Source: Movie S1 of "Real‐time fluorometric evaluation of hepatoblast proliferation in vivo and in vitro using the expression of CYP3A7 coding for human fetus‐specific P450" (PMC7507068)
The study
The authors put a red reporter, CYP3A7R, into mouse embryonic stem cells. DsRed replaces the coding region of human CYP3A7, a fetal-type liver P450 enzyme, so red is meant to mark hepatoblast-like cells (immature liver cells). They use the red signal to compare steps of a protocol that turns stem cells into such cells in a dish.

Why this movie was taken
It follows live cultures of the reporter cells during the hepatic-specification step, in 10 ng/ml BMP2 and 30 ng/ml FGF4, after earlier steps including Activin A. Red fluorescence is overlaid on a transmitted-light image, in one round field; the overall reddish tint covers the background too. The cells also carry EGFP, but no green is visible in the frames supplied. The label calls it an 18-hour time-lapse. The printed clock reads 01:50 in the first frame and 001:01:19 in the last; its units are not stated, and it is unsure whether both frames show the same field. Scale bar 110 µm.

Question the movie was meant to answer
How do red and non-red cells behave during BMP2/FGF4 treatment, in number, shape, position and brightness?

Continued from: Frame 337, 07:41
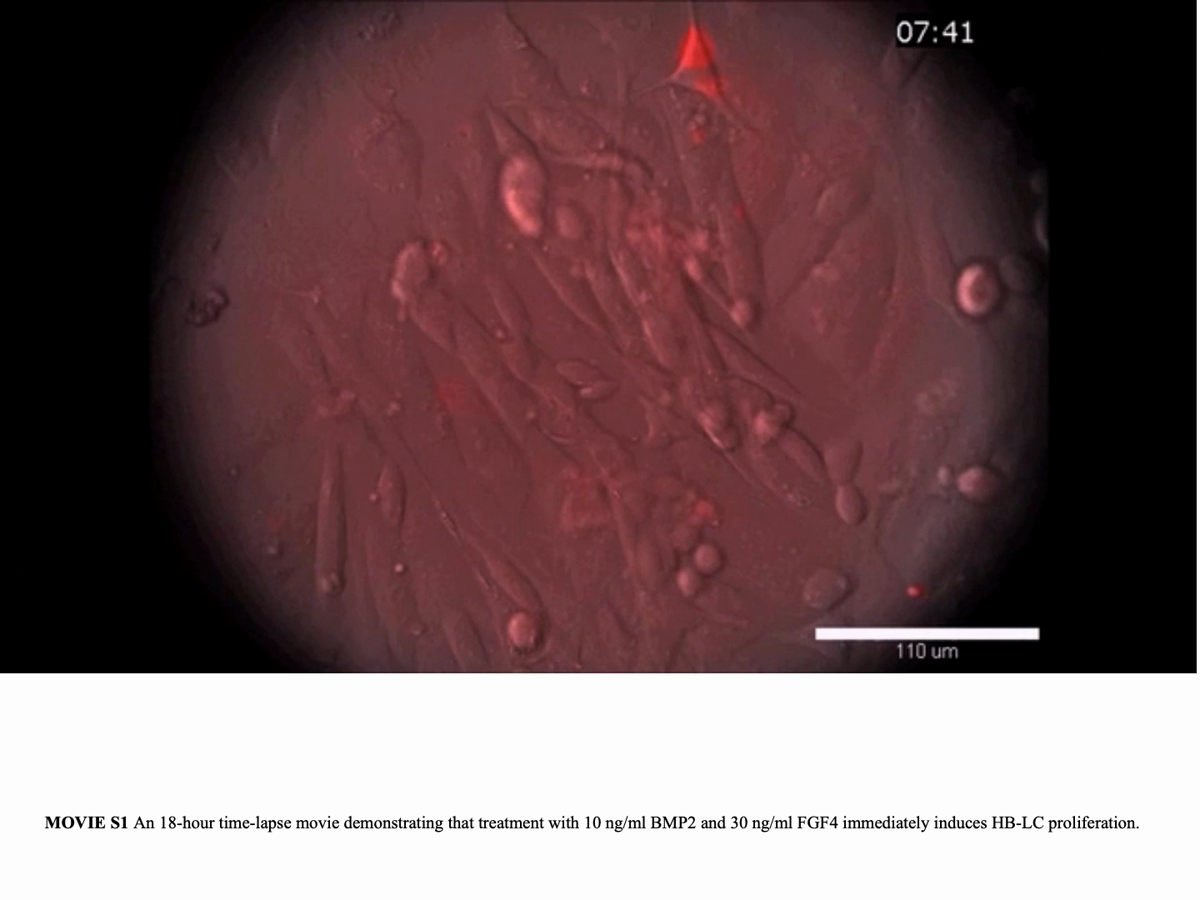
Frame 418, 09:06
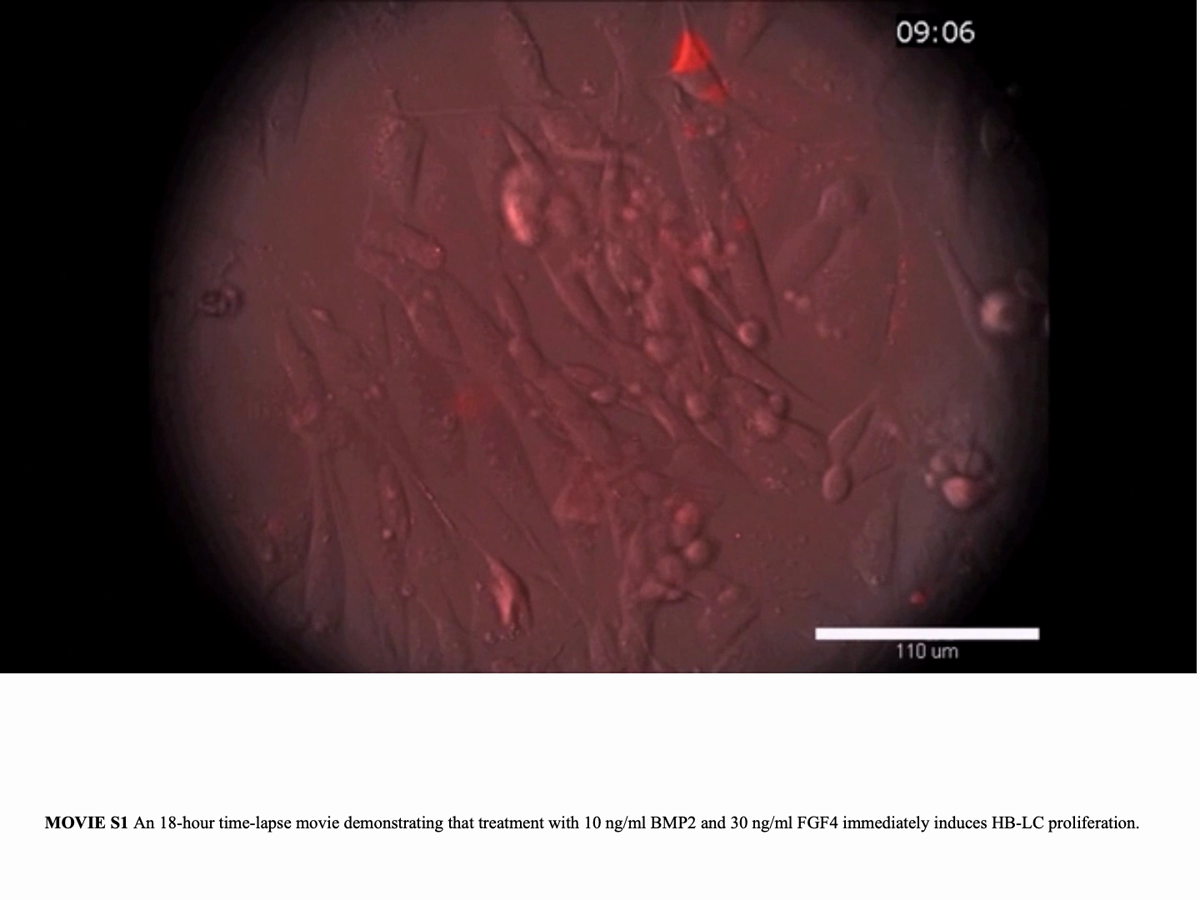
Division resumes across this interval (85 minutes if the clock is hours:minutes), again mostly in cells with little DsRed. The lobed cell at the layer's left side is two separate bodies by 07:49, which then elongate side by side and flatten, so the lobing at 07:41 was probably anaphase or early cytokinesis. A cell in the middle of the layer rounds by 08:15 and is replaced by two smaller bodies by 08:36, fitting another division.

The round cell at the lower margin stays single until 08:27, then flattens against its spindle-shaped neighbour by 08:49; this is re-adhesion, and two daughters aren't clear.

Beyond the layer's right side, a previously flat cell rounds up by 08:02 against a compact, weakly DsRed-tinged neighbour, then breaks into lobes from 08:36. They persist at 09:06, so either apoptosis or a blebbing mitosis remains possible. The neighbour doesn't break up; it only becomes rounder.

The compact DsRed body becomes rounder and looks brighter, probably because it thickens. It and the brightest cell stay undivided, with no clear new DsRed-positive cell.

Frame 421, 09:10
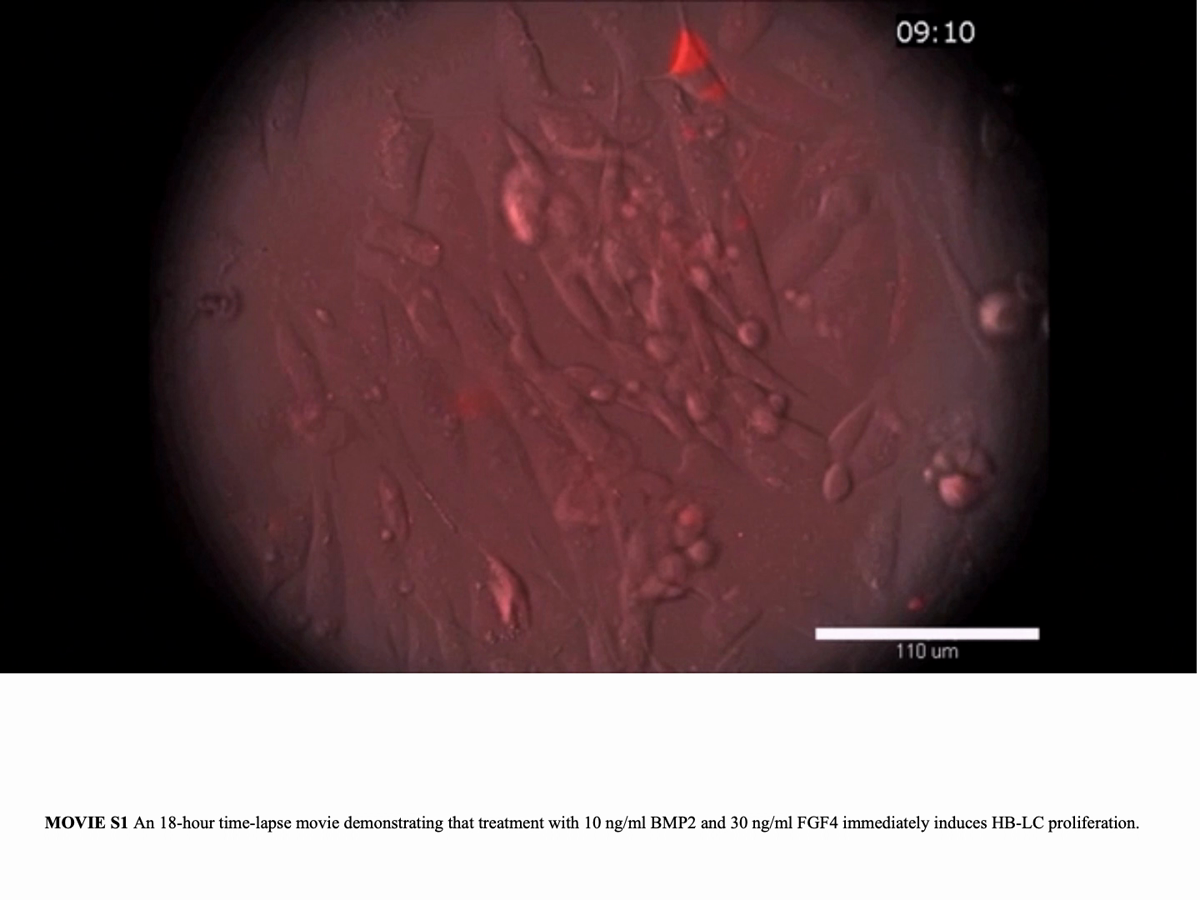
Little changes biologically in these 4 minutes (if the clock is hours:minutes): no cell clearly rounds up, divides or re-spreads, so this is a pause between the bursts of division seen earlier. The thin cell sheets beyond the layer's right side look more extensive, with sharper margins, but flat cells gain definition together across the field while the cluster at the far left edge fades. That points to a focus shift, not spreading. It also shows that the apparently open substrate there is largely covered by very thin cells.

The lobed cell at the right keeps its lobes, which cap the large rounded body of its DsRed-tinged neighbour. They have now lasted about 35 minutes, longer than the earlier blebbing ball took to flatten. This leans slightly toward apoptosis, though a late re-spreading would overturn it.

The brightest DsRed cell and the compact DsRed body persist undivided, and the round cells beside the latter remain unspread. A faint reddish, granular sheet at the upper right is too close to the background tint to count as new reporter expression.

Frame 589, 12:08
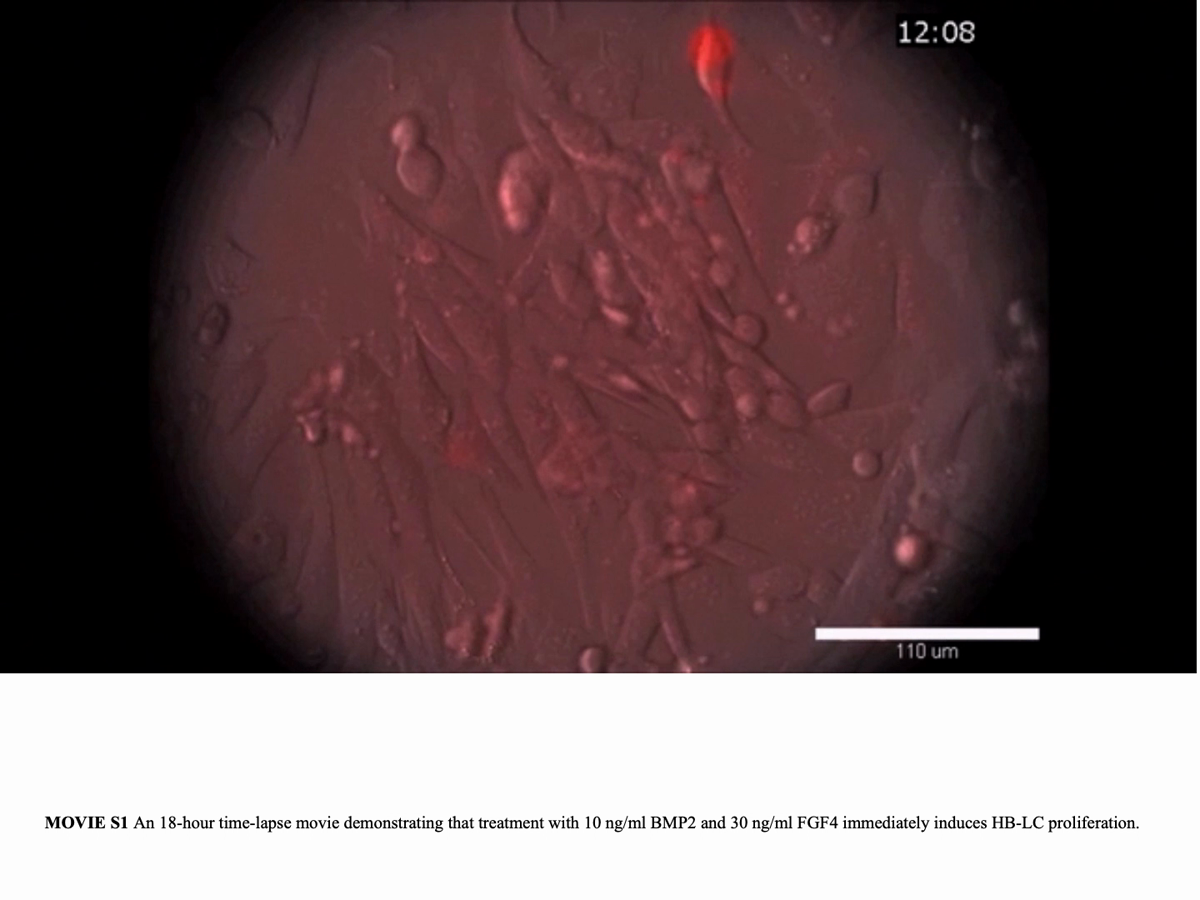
Division picks up again over these three hours (clock read as hours:minutes), mostly in cells without clear DsRed. Against the dim DsRed patch, a cell balls up by 09:31, two adjoining bodies stand there at 10:05, and both flatten by about 10:56. The DsRed stays with one body, while its sister shows none above its surroundings. Daughters should share a diffusible reporter, so an unlabelled cell probably divided beside or over the labelled one. Above the layer's left side, a round cell becomes a pair by 10:18. Its neighbour throws out lobes around 11:09 and is a less equal pair by 11:26, so blebbing here probably accompanied division.

The brightest cell pulls its angular margins into a teardrop with one tail, probably by contracting and detaching; its brighter look may reflect thickness, and it doesn't divide.

Beyond the layer, the lobed cell re-spreads: its lobes thin into flat, pointed sheets by about 10:35, which argues against death, though daughters aren't traceable. Its DsRed-tinged neighbour stays a smooth ball, long for mitosis. A flat cell retracts by 10:09, then becomes granular and shrinks, which suggests death. The round far-right cell elongates again without clear daughters.

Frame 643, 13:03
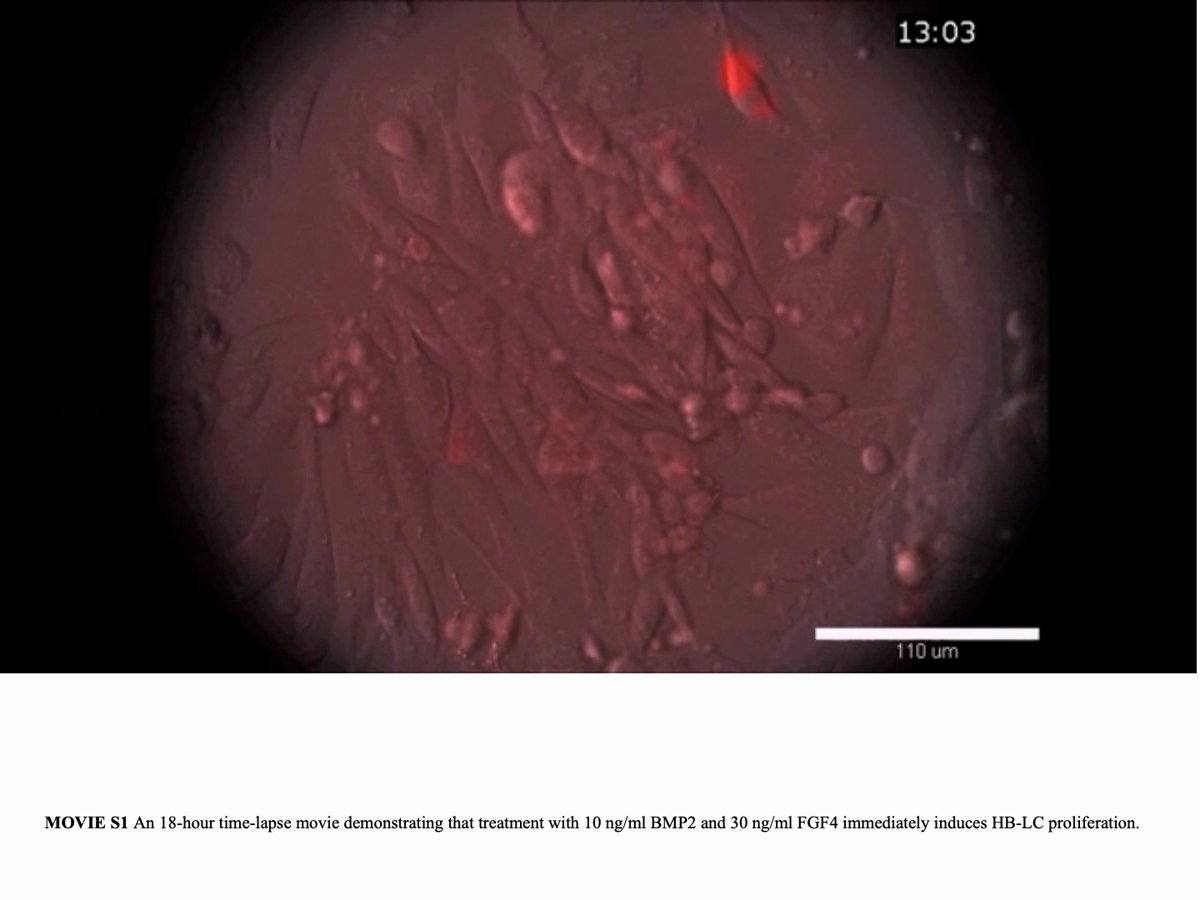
The strongest DsRed cell is migrating, with no sign of division. Over 55 minutes (clock read as hours:minutes), its body moves about 20 µm toward its former tail. That process shortens and broadens as a taper appears at the opposite end, with most movement after 12:34. This suggests that actomyosin moved the body along an anchored, leading process, so the "tail" I linked to detachment at 12:08 was probably adhesive.

Elsewhere, cells re-adhere. In the unequal pair above the layer's left side, the lower cell flattens around 12:46–12:55 and its partner starts broadening by 13:03, fitting sisters spreading after division. Oval cells at the layer's right margin elongate. The compact DsRed body also flattens and dims, probably because its protein lies in a thinner layer.

Beyond the layer, one flat cell retracts beside the shrunken granular cell. The DsRed-tinged ball has stayed round since about 09:14, making normal mitosis unlikely, though death isn't proven. No new division or convincing DsRed-positive cell is clear.

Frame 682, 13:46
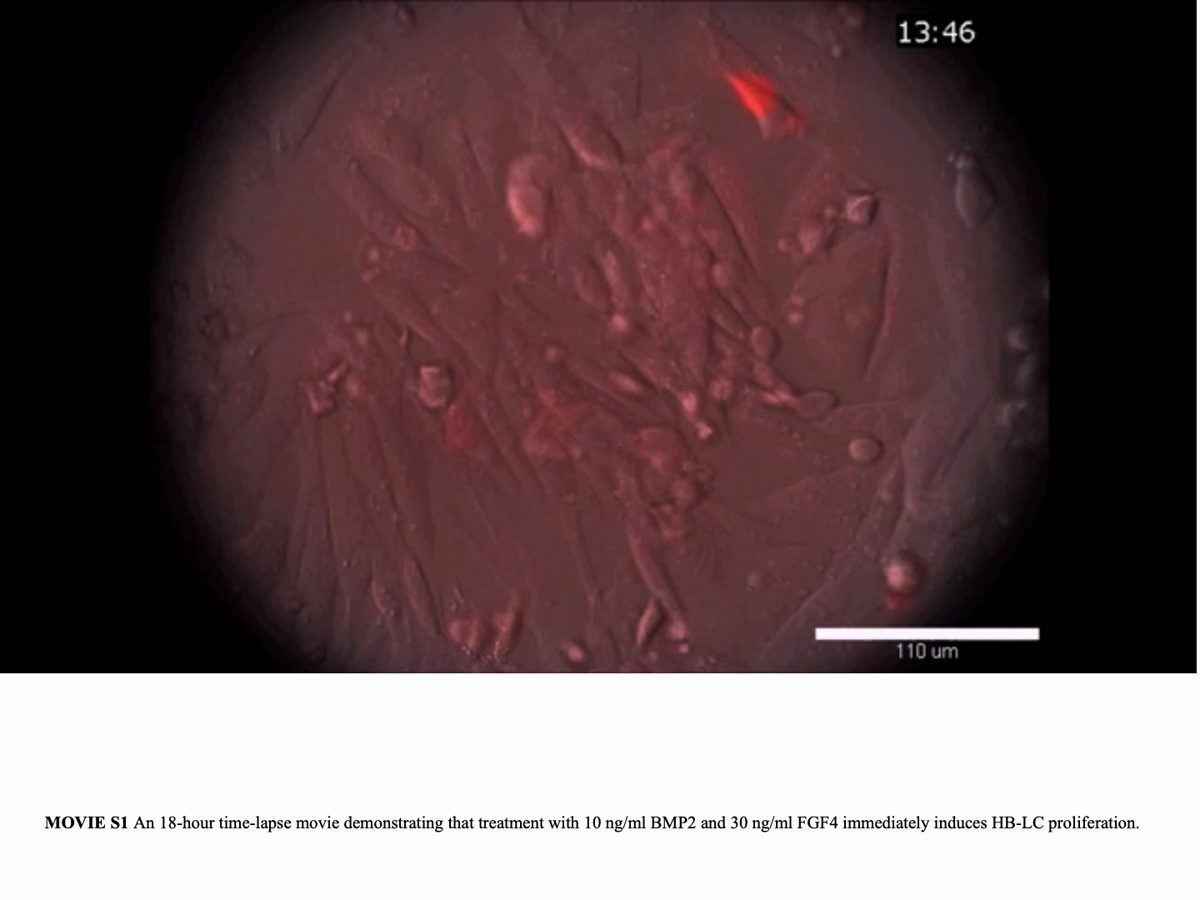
An unlabelled, flattened cell at the layer's left side has pulled in its whole length and rounded up within about 20 minutes (clock read as hours:minutes). It thickens into a granular spindle by 13:16, becomes compact and lobed by 13:25, and is a ball by 13:33, with a thin strand nearby that is probably a retraction fibre. By 13:46 the ball is angular and lobed. Early division and apoptotic blebbing both fit, and no daughters are visible.

The dim DsRed patch beside it stays put, so this is again an unlabelled neighbour rounding up next to the labelled cell.

The brightest cell keeps migrating the same way, roughly another 15 µm, with a broad, angular front and a longer trailing taper. This supports the earlier process having led the move. The slower sister above the layer's left side has now flattened too, completing that pair's re-spreading. The persistent ball beyond the layer remains round, and a small DsRed-bright body has moved against it from the field's edge. No cell clearly switches on DsRed.

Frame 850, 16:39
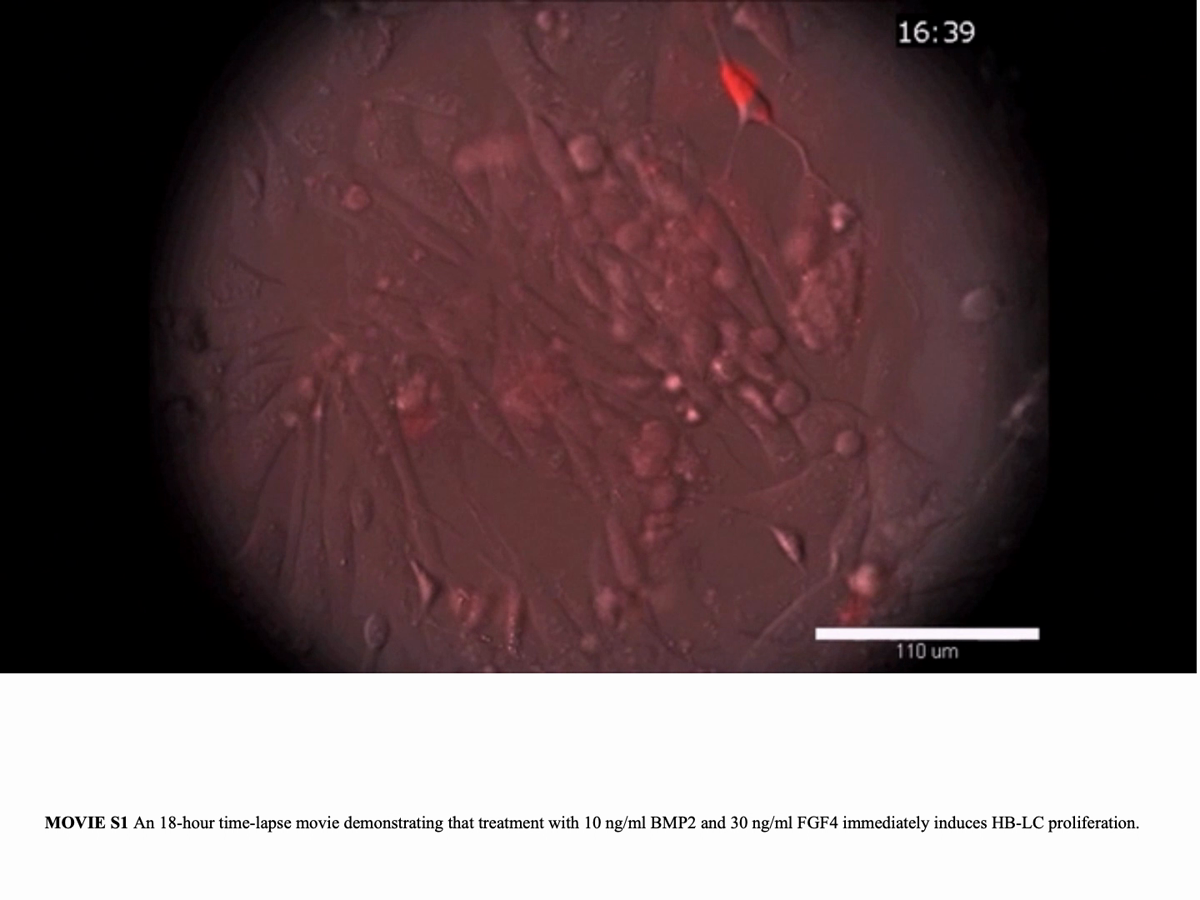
The strongest DsRed cell has stopped migrating and is sending out long, thin processes instead. Its broad front splits by about 14:11. By 16:39 two fine arms reach away from the body, the longer roughly 50 µm, while the body barely moves relative to its neighbours. The lamella between anchored points probably withdrew as the tips advanced, perhaps along existing strands. This shape isn't typical of a compact epithelial hepatoblast, but shape alone doesn't settle identity.

At the layer's right margin, elongated cells draw in and crowd into rounded bodies after 15:14; some may have divided, but parentage isn't traceable. Near the lower left margin, a round pair at 15:14 is gone by 16:14, possibly re-spread daughters. The thick upper cell present since the start tips over between 15:14 and 15:48 without dividing, as a weakly attached cell would.

The cell that balled up at the left stays compact and lobed, without clear daughters, now favouring death over normal mitosis. A small round cell off the layer's lower right margin becomes lemon-shaped by 15:02, then rounds again, suggesting it is alive; the DsRed-tinged ball farther out stays round. Nearby, a flat cell contracts into a granular mass. No new DsRed-positive cell is clear.

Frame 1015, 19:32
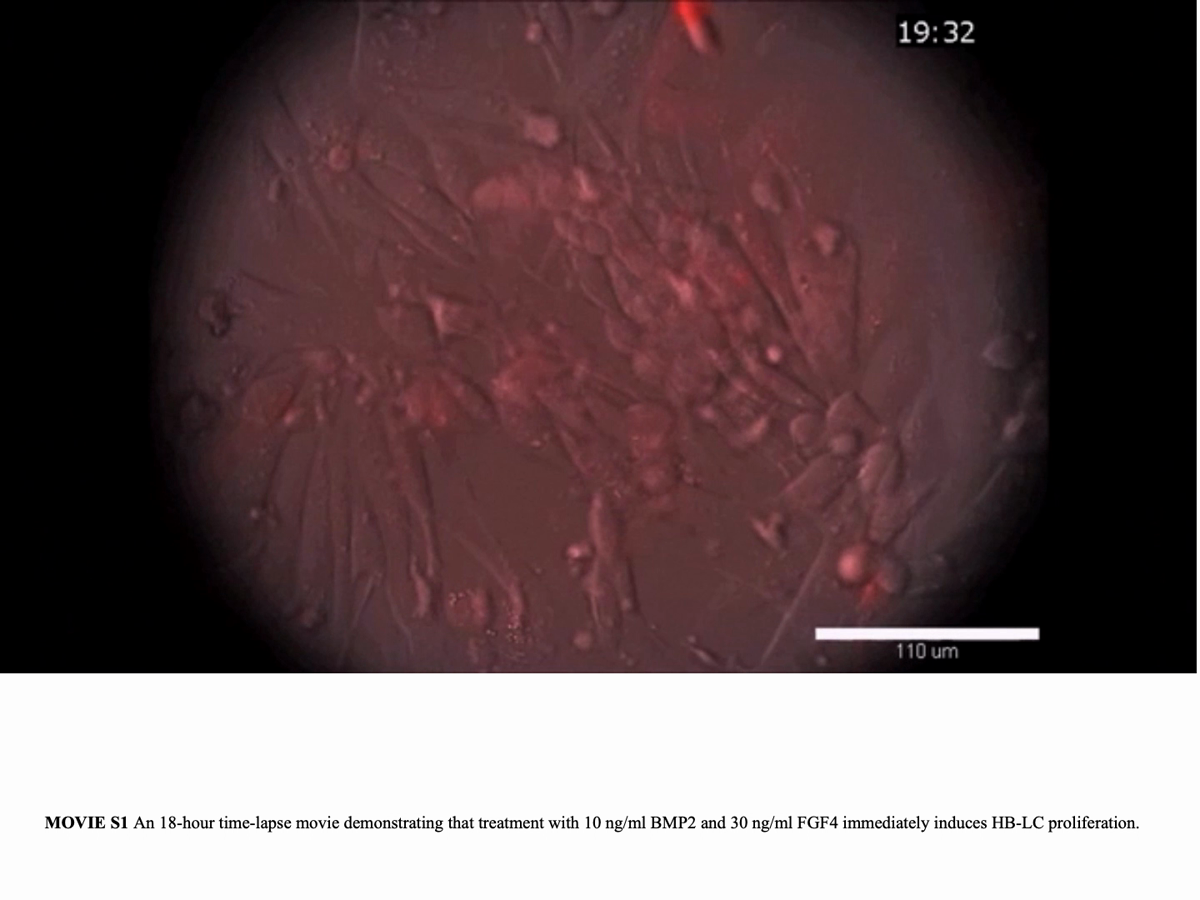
The strongest DsRed cell gives up its long processes and migrates the opposite way, while division continues in the layer. Both arms thin and are nearly gone by 18:07, leaving a spindle with a thread toward the field's edge; after 18:37 it moves that way, about 45 µm in 55 minutes (clock read as hours:minutes), until only part remains in view. The thread may have anchored the move. Its leaving view isn't reporter loss.

Near the layer's upper margin, a round unlabelled cell is pinched in two at 17:34 and is a pair by 17:42, a clear division. A cell above it balls up by 17:51, then stays shrunken and star-shaped, perhaps dying. The granular mass beyond the layer re-spreads into a thin, triangular sheet, mostly by 18:37, so its contraction was reversible. Above the left group, a granular cell balls up by 18:37 and is angular by 19:32, without traceable daughters. The DsRed-tinged ball at the lower right margin remains round.

A cell at the far left gains DsRed between 17:34 and 18:29, and a small focus appears in the central cluster by about 18:29. These are the best candidates yet for new expression, though entry from the dim edge, thickening or debris could explain them.

